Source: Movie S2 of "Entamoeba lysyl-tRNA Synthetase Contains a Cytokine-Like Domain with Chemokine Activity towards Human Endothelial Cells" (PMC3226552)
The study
The authors work on EELP, the C-terminal domain of lysyl-tRNA synthetase from the parasite Entamoeba histolytica, whose sequence resembles the human cytokine EMAPII. They make the protein in bacteria, purify it, and test whether human cells respond to it, using migration, calcium and binding assays.

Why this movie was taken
It belongs to the calcium assays, in which cells are given different purified proteins; a companion movie uses recombinant human EMAPII. Here HUVEC (human umbilical vein endothelial cells) loaded with the dye Fluo-4, which becomes brighter when cytoplasmic calcium rises, are given 10 nM EELP during recording. Single panel, spinning disk confocal microscope. The image is shown in false colour (dark purple to cyan); the colour scale is not explained. 106 frames; playback is accelerated 10 fold, but the frame interval and the moment of protein addition are not stated. No clock is printed. Scale bar 7 µm.

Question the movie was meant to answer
Does Fluo-4 fluorescence in these endothelial cells change during the recording with EELP, and if so, in which cells, when and how?

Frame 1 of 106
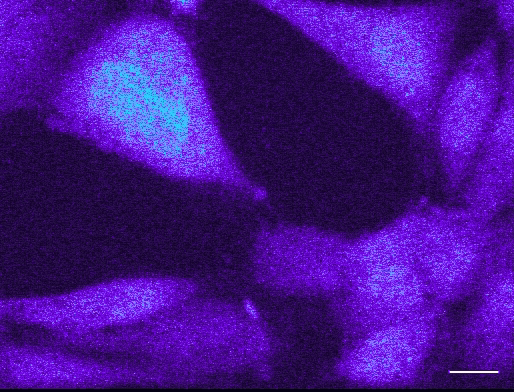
These human umbilical vein endothelial cells form an incomplete monolayer: spread and spindle-shaped cells touch along some borders and leave large bare gaps between them. Endothelial cells normally hold cytoplasmic calcium near 100 nM by pumping it out across the plasma membrane and into the endoplasmic reticulum. Many agonists break that balance when their receptors activate phospholipase C. The IP3 it makes opens ER calcium channels, and calcium entry from outside often sustains the rise, which can feed into contraction, junction opening and motility. The experiment asks whether EELP, the parasite's EMAPII-like domain, can engage such a pathway; which receptor it might use cannot be seen here.

The cells look like a population near rest, with most showing similar, modest Fluo-4 fluorescence that is smooth within each cell and has no evident wavefront. The broad cell between the two large gaps is clearly brighter, most of all over its centre. It may have higher calcium, but Fluo-4 is a single-wavelength dye, so more dye or a thicker, nucleus-containing region would look the same. One frame cannot separate these, nor show whether EELP is already present. Each cell's change from its own starting level will be the useful evidence.

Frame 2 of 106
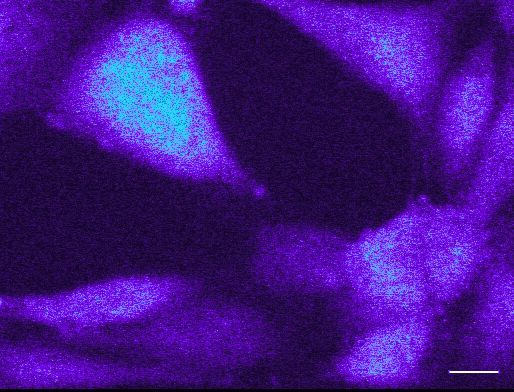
The cells probably did not mount a calcium response in this single step; the plane being sampled through them seems to have moved upward. Fluo-4 signal rises over the thick centres of the broad cell between the gaps and of the clustered cells below the right-hand gap. At the same time it falls in thin, spread regions, including the flat extension to the left of that cluster and the low cells along the bottom, and a small bright structure beside them disappears. Calcium released from the ER normally diffuses into thin cytoplasm too, so brighter centres with dimmer margins across several cells fit a focus shift better than IP3-driven release.

A real rise in the broad cell, on top of this shift, cannot be excluded. Narrower outlines could suggest contraction, but simultaneous shape change in so many cells within one frame is unlikely. If adding protein disturbed the dish, focus could jump, but that is a guess. Until focus is seen to hold, neither this frame nor the first is a safe baseline.

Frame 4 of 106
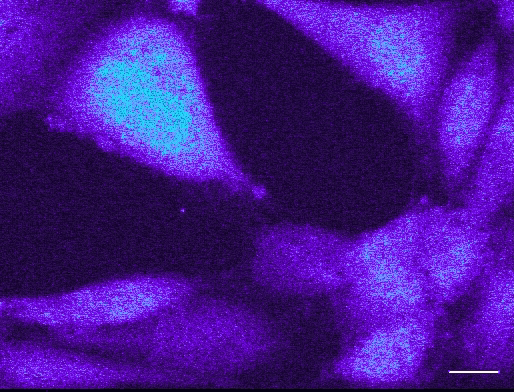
The cells still show no clear, population-wide calcium response; most of this change fits the sampled plane moving partly back down through them. Fluo-4 signal recovers in the thin, spread parts that had dimmed: the low cells along the bottom, the flat extension beside the cluster and the margins of the spindle cell at the right, which looks wider without a much brighter centre. The broad cell stays brightest, but its bright region does not spread, and the cluster's centres barely rise. IP3-driven release would be expected to lift a responding cell's centre as well as its edges.

The cell bordering the upper right of the large gap is the possible exception. It brightens stepwise over both its centre and its flank, and its centre already exceeds its level in the first frame, so a small calcium rise there is possible, though refocusing could contribute.

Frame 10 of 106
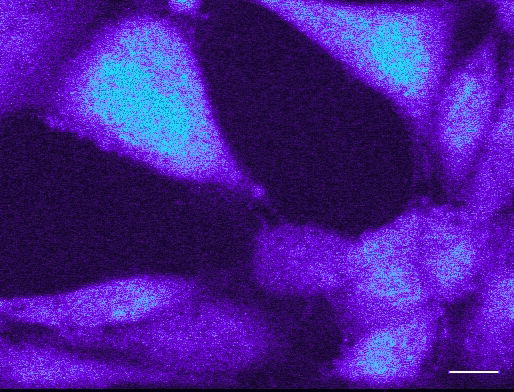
The cell at the upper right of the large gap now makes a better case for a real, slow calcium rise. Its Fluo-4 signal climbs steadily over these frames, across both its nuclear region and the arm running along the gap, until its centre matches the broad cell's. Nearly every other cell gains a little over the same frames: the broad cell around its bright core, the right-hand spindle, the cluster, and also the thin flat extension and low cells. The lowest cell of the cluster gains somewhat more. A gradual climb with no wavefront looks more like slow release or entry than the abrupt IP3-driven spike endothelial cells often give to strong agonists.

The gain shared by thin and thick cells alike is probably focus still settling toward the substrate, and fine strands, probably retraction fibres or thin adhesions, emerge between the broad cell's tip and the extension. That would not easily favour the upper-right cell so strongly. Without the addition time, EELP cannot be named as the cause.

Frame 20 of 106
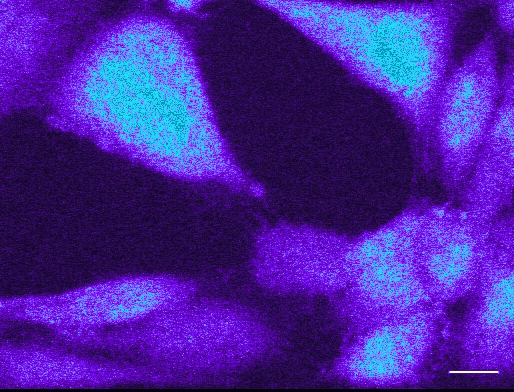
More cells now seem to be joining the slow calcium rise, each on its own schedule. The cell at the right edge beside the cluster starts modestly bright and climbs most clearly, gaining Fluo-4 signal through the second half of the interval. The lowest cluster cell and the two upper cluster cells stay nearly flat at first and then brighten, mainly over their centres. The cell at the upper right of the large gap keeps rising in both its centre and its arm but is levelling off by the end. The broad cell gains only a little. The low cells at the lower left and the flat extension finish their small shared gain early and then hold, which argues against a uniform gain in dye signal or illumination as the cause of the later rises.

Outlines hold fairly steady, so focus explains less than before, though a slight tilt could still favour one side. Staggered, gradual climbs suggest slow ER release or calcium entry with different thresholds per cell, rather than a synchronous spike. Tiny bright spots at the cluster's upper margin could be local calcium signals or dye-filled protrusions or vesicles. With the addition time unknown, a link to EELP remains unproven.

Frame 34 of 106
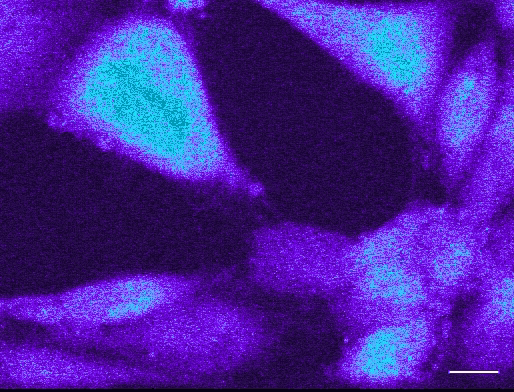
The endothelial cells still show no shared calcium surge, and their slow changes now diverge. The broad cell's Fluo-4 signal climbs gradually over its core throughout the interval, while the spindle-shaped cell at the lower left gains modestly and the lowest cluster cell gains early and then holds. Both upper cluster cells pass a low, early peak and then fall back. The right-edge cell holds its raised level until about frame 28 and then dims, and the cell at the upper right of the large gap stops rising and slips back slightly. These four cells therefore show a small, slow rise and partial recovery.

Opposite changes argue against dye bleaching as the only cause. They could reflect calcium leaking in or being released in some cells while pumps clear it in others. A tilt or small focus drift could also favour the left side, although the lowest cluster cell holding its gain beside the dimming right-edge cell fits a simple tilt poorly. The flat extension loses a little. Nothing marks a moment when EELP acted.

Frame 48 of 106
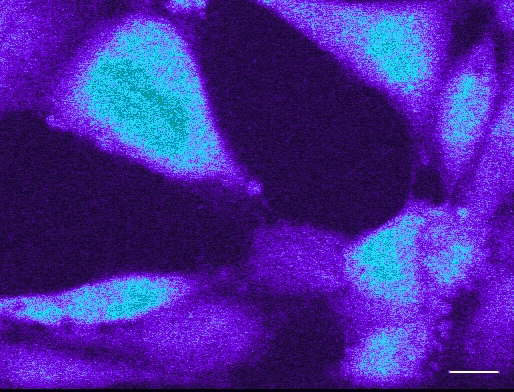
Several separate endothelial cells now enter a steeper calcium rise. The left-hand upper cluster cell changes little at first, then its Fluo-4 signal climbs quickly late in the interval, from its core to its margin along the gap. The lower-left spindle cell follows almost together, brightening along its thin tail as well as its centre, and the right-hand spindle cell gains more modestly. The upper-right cell keeps slipping until about frame 43, then turns and climbs again. Whole-cell gains with stable outlines fit calcium release or entry better than refocusing.

In the right-hand upper cluster cell a single small spot, probably a protrusion at its upper margin, brightens strongly from about frame 43 while the body behind it gains much less. This could be a local calcium rise in a thin process. Meanwhile the right-edge cell falls close to its dim surroundings and the lowest cluster cell declines, so pumps are probably clearing calcium there. The broad cell nearly plateaus.

The flat extension stays dim against the brightening cluster cell, so this rise does not visibly spread to its neighbour. Similar late onsets in distant cells could reflect a shared stimulus such as EELP reaching cells of differing sensitivity, but spontaneous activity remains possible.

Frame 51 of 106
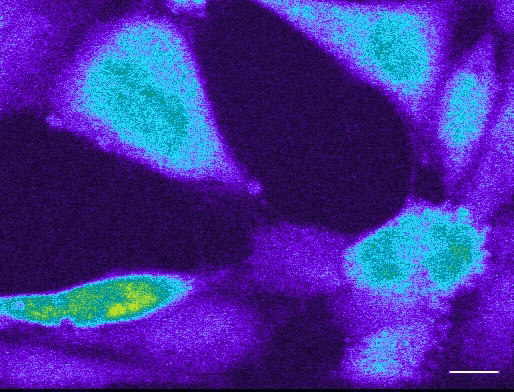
Two separated groups of endothelial cells now show the first abrupt calcium rises of the movie. In the lower-left spindle cell the rise starts in the tail: its Fluo-4 signal jumps first and by frame 50 equals or exceeds that of most of the body. The tail then slows while the body surges past it, about two frames behind. This order fits calcium release spreading along the cell from the tail to the thick, probably nuclear region.

The right-hand upper cluster cell, whose marginal spot was already bright, changes modestly at first, then jumps over the last two frames and surpasses its left neighbour, which keeps climbing more gradually. Such acceleration suggests regenerative release, in which calcium helps open more IP3 receptors on the ER, although entry could contribute. The cluster neighbours might share IP3 or calcium through gap junctions, but that cannot explain the distant spindle cell; a common stimulus such as EELP could, as could coincidence.

The upper-right cell and the right-hand spindle also gain, without a jump. The flat extension and lowest cluster cell do not join, and the broad cell stays level.

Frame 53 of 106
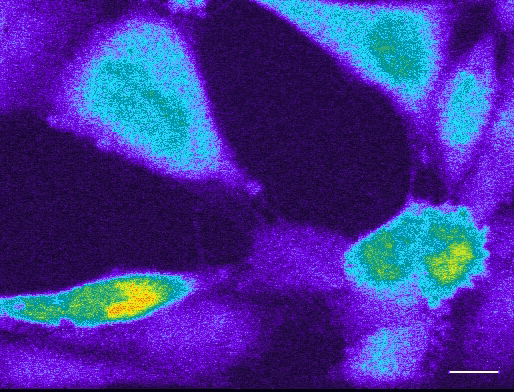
The two responding groups carry on with their calcium rise, but each cell is in a different phase. The right-hand upper cluster cell makes most of its jump in the first step and then slows, as expected when ER release begins to be matched by pumping or by closing IP3 receptors. Its left neighbour keeps climbing at a steadier pace. That neighbour began its gradual rise earlier, so the right-hand cell did not simply pass a signal to it; the two cells differ in how abruptly they release calcium. In the lower-left spindle cell the body keeps climbing while the tail levels off, so the rise has moved from tail to body. The thick body probably holds the nucleus, where Fluo-4 often reads brighter, so this contrast may overstate the calcium difference.

The right cluster cell's spiky margin and lower lobe stand out more, probably because dye in existing thin processes brightens, rather than because the cell has spread. The upper-right cell now climbs clearly over both its centre and its arm, making it a third responding site. The broad cell and flat extension stay out, so responsiveness remains patchy.

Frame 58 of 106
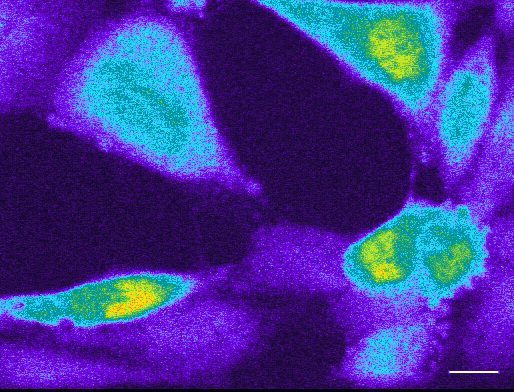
The calcium response peaks in the upper-right cell while the earliest responders begin to recover, so each endothelial cell runs its own transient. The upper-right cell's Fluo-4 signal climbs steeply over its centre and along its arm, then nearly levels off at the end, a far faster rise than its earlier slow drift. The right-hand spindle cell gains more slowly, and the lowest cluster cell, which had been declining, begins a gentle rise.

The right-hand cluster cell fades after the first step or so, whereas its left neighbour keeps rising and overtakes it. Freely shared calcium should make the two converge, so this crossover weakens simple gap-junction equilibration, though a delayed messenger signal remains possible. The lower-left spindle cell peaks early and then declines slowly, its tail more clearly than its body, probably as pumps clear the thin cytoplasm faster.

Staggered peaks in separated cells fit a common stimulus acting on cells of differing sensitivity, and sensitivity does vary between neighbouring endothelial cells in intact arteries (PMC4836367), but EELP remains unproven as that stimulus. The broad cell and flat extension still do not join.

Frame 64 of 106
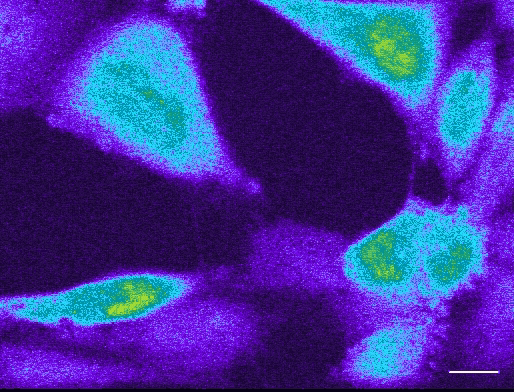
The main responding endothelial cells now recover together: calcium removal outpaces release and entry. Fluo-4 signal falls gradually in the lower-left spindle cell, the upper-right cell and the left-hand upper cluster cell, which holds its peak for about one frame first. The right-hand cluster cell, already past its peak, loses signal more slowly, so the two neighbours' levels draw closer. The right-hand spindle reaches a late, low crest and starts to turn down. The lowest cluster cell does the opposite and keeps gaining slowly.

ER calcium pumps and plasma-membrane extrusion probably drive the recovery as IP3 receptors close. The slow fall, with centres still well above the flat extension, could mean some release or entry continues. The steady broad cell and the rising lowest cluster cell argue against bleaching or fading illumination. The spindle's tail still shows its small ring, probably dye around a vesicle, and the strand beside the large gap stays distinct, so the softer cluster margins reflect dimming dye in thin processes rather than lost focus. A fading transient alone does not reveal whether EELP triggered it.

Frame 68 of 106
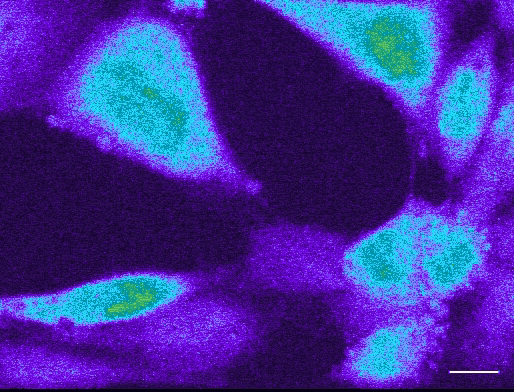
The responding endothelial cells keep clearing calcium, and the recovery is now plain in all of them. The left-hand upper cluster cell loses Fluo-4 signal fastest, fading step by step until its core nearly matches its right-hand neighbour's, which falls more gently. That convergence could suggest exchange through gap junctions, but both cells are dropping, so separate returns toward rest explain it equally well. The lower-left spindle cell dims steadily and the upper-right cell most clearly in the second half of the interval; both remain brightest over their centres. The right-hand spindle, which rose less, also eases down a little.

The broad cell holds and the lowest cluster cell gains slightly. Together with the absence of any rebound in the responders, this makes calcium removal by ER and plasma-membrane pumps a better explanation than bleaching. Different decay rates probably reflect differing pump activity or residual release and entry. No second steep rise begins, so this movie shows no repeated oscillation so far.

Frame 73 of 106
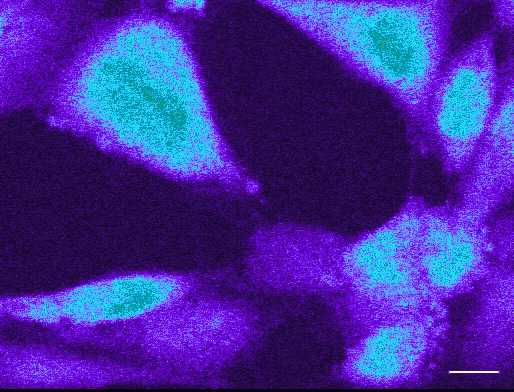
The responding endothelial cells keep clearing calcium, with no new surge or rebound. The upper-right cell and the lower-left spindle cell lose Fluo-4 signal step by step over their centres, and the upper-right cell falls to about the level of the broad cell, which took no part in the steep rises. The left-hand upper cluster cell, level with its right-hand neighbour early in the interval, now drops slightly below it. Simple equalising through gap junctions would not carry it past its neighbour, so two separate recoveries fit better.

The broad cell and right-hand spindle change little. The lowest cluster cell has stopped gaining and stays near its highest level. Loss concentrated in the earlier responders favours ER and plasma-membrane pumping over bleaching. The strand bridging the cells beside the large gap fades too, as it would if it is a thin process of the recovering cells, since the broad cell's edge stays as sharp as before. The steep responses look like single, slowly decaying transients so far; HUVEC given histamine in other work often show a similar fast rise and slow decay (PMC4873241). The decline does not identify EELP as the trigger.

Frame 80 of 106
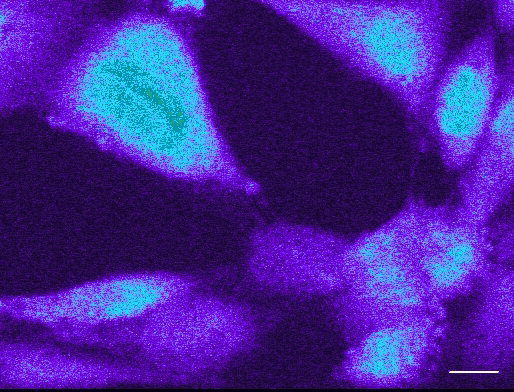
The responding endothelial cells are returning toward their starting calcium levels, with removal still exceeding release and entry. Fluo-4 signal falls step by step in the upper-right cell, over its centre and arm, and it drops below the broad cell. The lower-left spindle cell dims along its tail as well as its body, leaving only a small bright core.

The left-hand upper cluster cell falls further below its right-hand neighbour, which holds longer and weakens mainly near the end. The widening difference again points to two separate recoveries rather than calcium equalising through gap junctions. The lowest cluster cell, which rose late, now begins a mild decline.

The broad cell and right-hand spindle hold nearly steady, and faint strands between the broad cell's tip and the flat extension remain visible while the responders dim, so bleaching or defocus explains little. ER and plasma-membrane pumps probably drive the loss. No cell rises anew, so each steep transient still looks single; EELP's role remains unresolved.

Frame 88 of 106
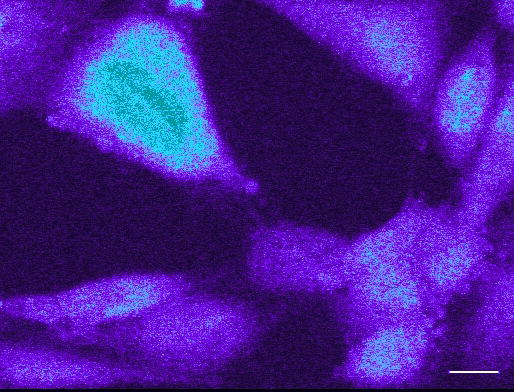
Calcium decline now reaches a cell that had stayed raised while the main responders recovered. The right-hand spindle cell holds its Fluo-4 signal at first, then fades stepwise over its centre while its outline stays put, and the lowest cluster cell's decline steepens. Both had gained signal slowly before, so pumps are probably now clearing a long-lasting calcium elevation in them. The upper-right cell, lower-left spindle and right-hand upper cluster cell continue falling, whereas the left-hand cluster cell, already low, falls less.

The broad cell, the flat extension and the low cell beside the lower-left spindle stay almost level, so uniform bleaching cannot explain the pattern. The strand beside the large gap also fades, but the broad cell's edge stays sharp, so a focus shift probably adds little. No cell starts a second abrupt transient, and EELP's role stays unresolved.

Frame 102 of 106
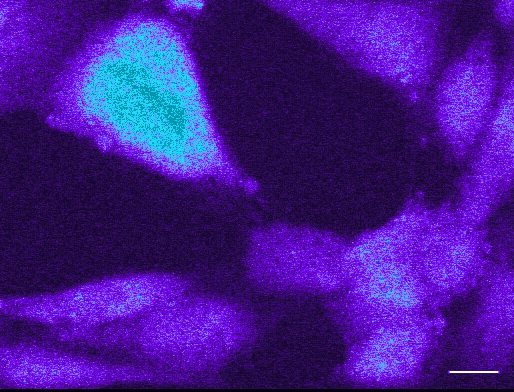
The right-hand spindle cell is now completing a slow calcium recovery that began later than in the main responders. Its Fluo-4 signal falls almost continuously, with the clearest drop early in the interval, until its core has lost most of its contrast with the surrounding cytoplasm. The upper-right cell, lower-left spindle, lowest cluster cell and right-hand upper cluster cell also dim more gently, so ER and plasma-membrane pumps probably still outpace residual release or entry.

The left-hand upper cluster cell, the flat extension and the much brighter broad cell change only slightly, and one low cell at the bottom does not dim at all. Uniform bleaching therefore cannot explain the spindle's larger loss. The elongated cell touching the spindle and the cell at the upper left edge fade slowly as well, so a little bleaching, or a small tilt, may add to these late, gentle declines.

No cell starts a second steep transient. The steep response looks like single, staggered rises in a subset of cells, but without the addition time or an untreated control, spontaneous activity cannot be separated from an EELP effect.

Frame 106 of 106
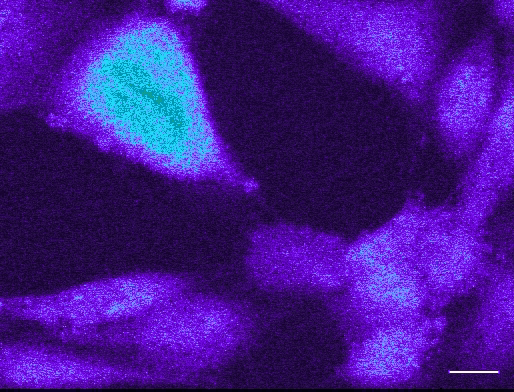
The endothelial cells end the recording in a nearly steady state, with calcium removal and release or entry roughly balanced. Fluo-4 signal in the two upper cluster cells, the lower-left spindle cell and the upper-right cell only drifts by small amounts, and the right-hand spindle cell's slow fall has largely stopped. No cell starts a second steep transient, so if a stimulus is still present, it does not drive repeated large ER release here.

Across the movie, calcium probably rose steeply and recovered once in a subset of cells, from about the midpoint, with staggered peaks and slower decay. In the upper-right cell, and more faintly in both upper cluster cells, a small slow rise and dip came first. The lowest cluster cell showed two slow, low rises instead of a steep one. The broad cell stays brightest; it took no part in the steep phase but gained signal slowly, and sustained calcium, heavy dye loading or thickness could keep it bright. The pattern is compatible with EELP acting on cells of differing sensitivity, but without the addition time or a control, spontaneous activity remains equally open.

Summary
Endothelial cells keep cytoplasmic calcium low by pumping it out of the cell and into the ER. Fluo-4 brightens when release or entry outpaces those pumps. No clock is printed, so times are frame numbers. A focus shift at frame 2 dims all thin regions, which recover together until about frame 15. On top of this, the upper-right cell, the right-edge cell, the cluster cells and others brightened slowly and unevenly, with low peaks near frames 18–29. The right-edge cell had faded again by about frame 42, and the upper-right cell dipped until frame 43. Between about frames 40 and 58 four cells rose steeply: the right-hand upper cluster cell peaked near frame 53, the lower-left spindle near 54, and the left-hand upper cluster cell and the upper-right cell near 58. The right-hand spindle rose less, cresting near 60, and the lowest cluster cell made a second slow rise to about 68. The steep responders declined over tens of frames, probably through ER and plasma-membrane pumping; the right-hand spindle faded mostly after frame 82. By frame 106 these cells were close to their first-frame brightness, whereas the broad cell remained brighter than at the start. No cell showed a second steep rise. Regenerative IP3-driven release is a plausible mechanism for the steep rises, but the movie does not test it.

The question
Yes, Fluo-4 fluorescence changes. The movie answers which cells, when and how fairly clearly, but whether EELP caused it only partly. Frames 1, 20, 53, 73 and 106 show the sequence: slow early gains, steep rises, then decay. The upper-right cell's peak falls between these frames, near 58. The flat extension changes only slightly after the early focus recovery, and the broad cell gains only slowly. Return toward starting brightness in some cells while others hold makes bleaching or focus drift an inadequate explanation. The companion rhEMAPII recording shows the same kind of staggered single transients in a subset of cells. It also has a sudden dimming across many cells, at about frame 8, recovering over the next frames, with steep rises only some 55–75 frames later. If such a jolt marks protein addition, EELP was added near frame 2 here and the steep rises began roughly 45 frames later; that is a guess. Neither movie is an untreated control. In rat neurons, loading Fluo-4 itself increased spontaneous calcium spikes (PMC2835761), so a buffer-only recording matters. The response is compatible with EELP but not shown to be caused by it.

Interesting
First, the lower-left spindle's rise began in its tail about two frames before its body, and the right-hand upper cluster cell had a bright spot at its margin from about frame 43, several frames before its body jumped. Release may start in thin processes and spread inward. I am confident of the order, less of the cause, because thin and thick regions report dye differently. Faster imaging with a ratiometric indicator and a nuclear marker would test it.

Second, the flat extension stays dim in frame 53 while the adjoining cluster cell is bright, and the two upper cluster cells peak about five frames apart and then cross again during recovery. Calcium or IP3 may not pass effectively between them, or the neighbour may be unresponsive. I am confident of the contrast, less of the cause. Uncaging IP3 in one cell, with and without a gap-junction blocker, would test it.

Third, the broad cell gained signal slowly and kept most of it. It may sustain calcium entry, or simply carry more dye or be thicker; confidence in sustained calcium is low. Removing external calcium, then calibrating with ionophore, would distinguish these.

